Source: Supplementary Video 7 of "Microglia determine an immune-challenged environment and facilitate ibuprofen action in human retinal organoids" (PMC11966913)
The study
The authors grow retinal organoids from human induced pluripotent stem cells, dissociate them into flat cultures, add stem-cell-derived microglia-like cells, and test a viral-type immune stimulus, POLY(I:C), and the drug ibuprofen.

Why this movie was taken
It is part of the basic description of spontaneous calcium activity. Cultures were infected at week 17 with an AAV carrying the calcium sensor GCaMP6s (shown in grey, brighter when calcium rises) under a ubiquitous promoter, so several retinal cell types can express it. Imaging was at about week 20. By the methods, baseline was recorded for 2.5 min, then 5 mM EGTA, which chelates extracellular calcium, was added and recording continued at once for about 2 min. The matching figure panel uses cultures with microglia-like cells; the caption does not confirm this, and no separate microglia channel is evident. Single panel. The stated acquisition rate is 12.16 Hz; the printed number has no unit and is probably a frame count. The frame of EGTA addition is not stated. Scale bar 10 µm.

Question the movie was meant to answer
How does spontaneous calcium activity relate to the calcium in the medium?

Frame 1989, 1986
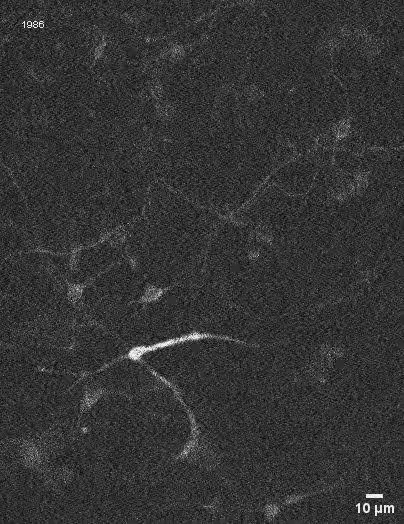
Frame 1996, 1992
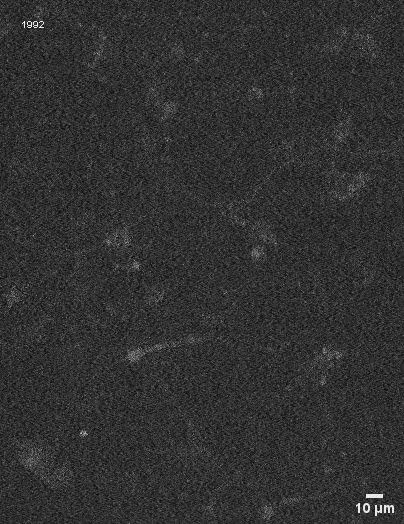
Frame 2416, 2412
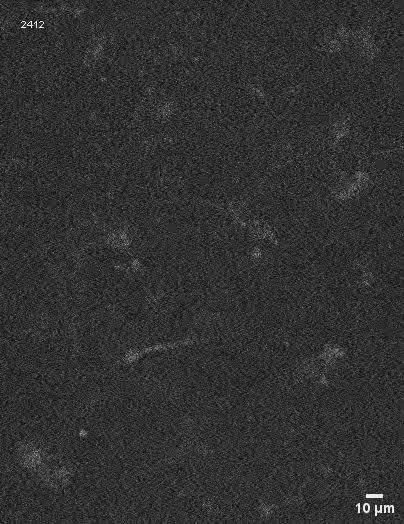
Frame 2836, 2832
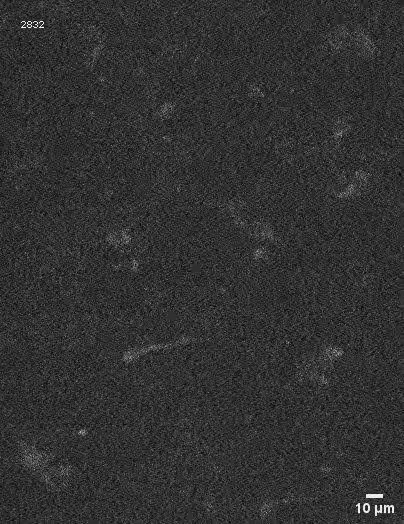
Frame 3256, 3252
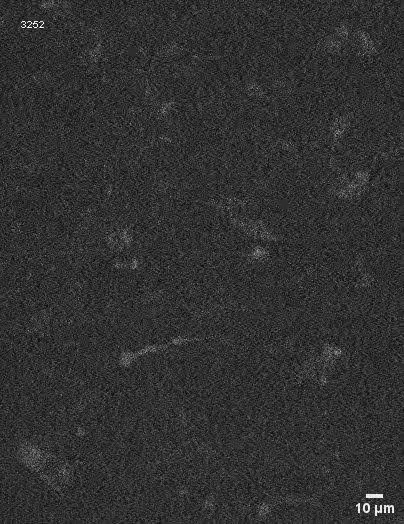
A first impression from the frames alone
After the probable EGTA addition, mostly quiet cells produce slow, local calcium rises, some recurring. Seen: rises near 2100, 2094, 2130, 2184, 2220, 2430, 2544, 2640, 2796, 2900 and 3084, taking 2–3 s to rise and about as long to fall, at sites with little or no earlier activity. Some sites repeat two or three times, and later events are fewer or weaker. Known: store release can continue without outside calcium until the stores run down. Inference: a second, store-driven type of signal, perhaps glial. It may be present throughout but hidden, or it may be triggered by low outside calcium, which in other cells opens hemichannels and calcium-sensing pathways. A slightly different focal plane is a real alternative.

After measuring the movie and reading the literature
Silent retinal cells flash after calcium is removed
In one human retinal culture, after calcium in the medium was bound by EGTA the active nerve cells went dark, while seven previously quiet spots showed brief calcium rises, six of them within about 20 seconds; the paper does not mention this and its cause is untested.

Limits first: this is one field with one EGTA addition. There is no vehicle control, store depletion, z-stack or cell-type stain, so cause, calcium source and cell identity are untested.

The movie was made to show that spontaneous activity needs calcium in the medium. For the bright neurons it does. At 164 s, matching the stated baseline, the brightest cell falls from 164 to 75 grey levels in one kept step. The sensor normally fades more slowly, so I infer a pause or cut.

The field is not silent afterwards. Twelve events at seven places were measured, and an eighth place was already fading when recording resumed. The largest rises 25 grey levels, 28 times its earlier fluctuation. One cell fires three times with shrinking size (10.8, 7.8, 6.1). The observation is real.

Parts of the first reading fail. The short neurite's region fluctuated as much before, and one upper-edge site had a weak earlier rise. The events are not a slower class: median width is 5.4 s after and 5.15 s before.

Timing is the main clue. An automated search found seven newly active sites, six peaking within 20 s of the splice. The same search in four other movies gave two early sites of eleven (p = 0.009, post hoc). The number of sites is weak evidence: other movies give one to five. A time-reversed piece of the baseline was also early, two of two.

Focus did shift, but I now weigh it less. Among 66 static structures chosen without favouring either half, median contrast was unchanged (0.98), though a tenth gained twofold or more. Four of the six sites tested for hiding had unchanged or lower resting contrast; two gained, including the left-edge cell.

Brief events in quiet thin processes also occur in normal calcium, in two of four movies. TTX was filmed five minutes after addition and EGTA at once, so a pipetting response is uncontrolled.

I favour an addition-provoked response (62%): low calcium 37%, mechanical or purinergic 25%. Stores are the likely source by inference. Glia is a guess: the paper shows one GFAP-positive cell, but co-stains the sensor only with neuronal and photoreceptor markers.

The paper says transients stopped, plots baseline-active cells near zero and excludes background transients. The nearest precedent is white adipocytes, where EGTA medium provokes store-dependent events. What is left as new is their appearance in one human retinal field. A vehicle addition at fixed focus would test it.

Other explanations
1. Focus change revealed always-active cells, about 22% (was 30%). For: 10% of 66 structures gained 2-fold or more; resting contrast at 169,32 rose from 1.29 to 2.48 and at 75,254 from -0.55 to 0.60; two of three fitted puncta brightened or held while the first dimmed. Against: resting contrast was unchanged or lower at 128,251, 9,80, 161,187 and 36,112; hiding the six testable sites' largest events needs gains of 2.0-5.6 fold, reached by only 3-12% of structures each. That fraction is not independent between neighbouring sites. Focus does not predict early timing.
2. Mechanical or purinergic response to pipetting, about 25%. For: recording resumed at once, early burst, one cell already falling. Against: first event at 45 s at one site and repeats to 90 s. No vehicle control exists.
3. Rare ongoing events unrelated to EGTA, about 12%. For: TTX and untreated examples, the earlier rise at 9,80, 1-5 newly active sites elsewhere. Against: 6/7 early against 2/11.
4. Damaged or dying cells leaking calcium, about 3%. Against: events return to baseline and two sites outside the neurite repeat.
5. Noise, drift or compression, about 1%. Excluded by size, shape, repeats and blank regions.

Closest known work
Nearest opened: PMC8347185, white adipocytes. Calcium-free medium with 0.5 mM EGTA gives immediate oscillations (45%), delayed oscillations (23%) or single transients (32%); thapsigargin and IP3-receptor block abolish them; Cx43 block abolishes the oscillations; most ATP vesicles are released within 20-30 s. Same: low outside calcium, early onset, single and repeated rises. Different: cell type, full pharmacology, no neurons. Left as new: only that such events appear, in one human retinal culture field, while neurons fall silent.
PMC5640625 (opened): mechanically started astrocyte waves; transient rises survive calcium removal and need stores. Different: stimulated, propagating.
PMC3893197 (opened): TTX-resistant store and IP3-dependent slow oscillations in striatal neurons and astrocytes; in normal calcium in the passages read.
PMC11204158 (opened): review, low outside calcium opens connexin hemichannels.
PMC4566075 and PMC8806189 (opened): Müller glia transients in developing mouse retina, wave-linked and spontaneous; no EGTA-in-the-bath test in the passages read; BAPTA-AM abolished them in the second.
PMC7438061 (search opening only): store-dependent local transients in oligodendrocytes.
10 searches, openly licensed papers only: no report of EGTA-provoked events in human retinal cultures found.

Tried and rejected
Slower kinetics as a separate class: rejected. Every listed site newly active: rejected for the short neurite, weakened for 9,80. Number of newly active sites as evidence by itself: rejected, 7 here against 1-5 elsewhere and 2-4 in baseline splits; timing was used instead. Viewed hits elsewhere are mostly branched, neuron-like cells, and one bright round body. Uniform-timing p of 0.0002: replaced by the comparison with other movies, p = 0.009. First focus test, structures chosen after the splice (median 1.23) or before it (0.25): both biased by selection, replaced by the 66-structure test. The multiplied focus probability printed there is not used, since focus is shared between sites. Finding the cut in the TTX and blocker movies by image change failed; the published 150 s boundary was used.

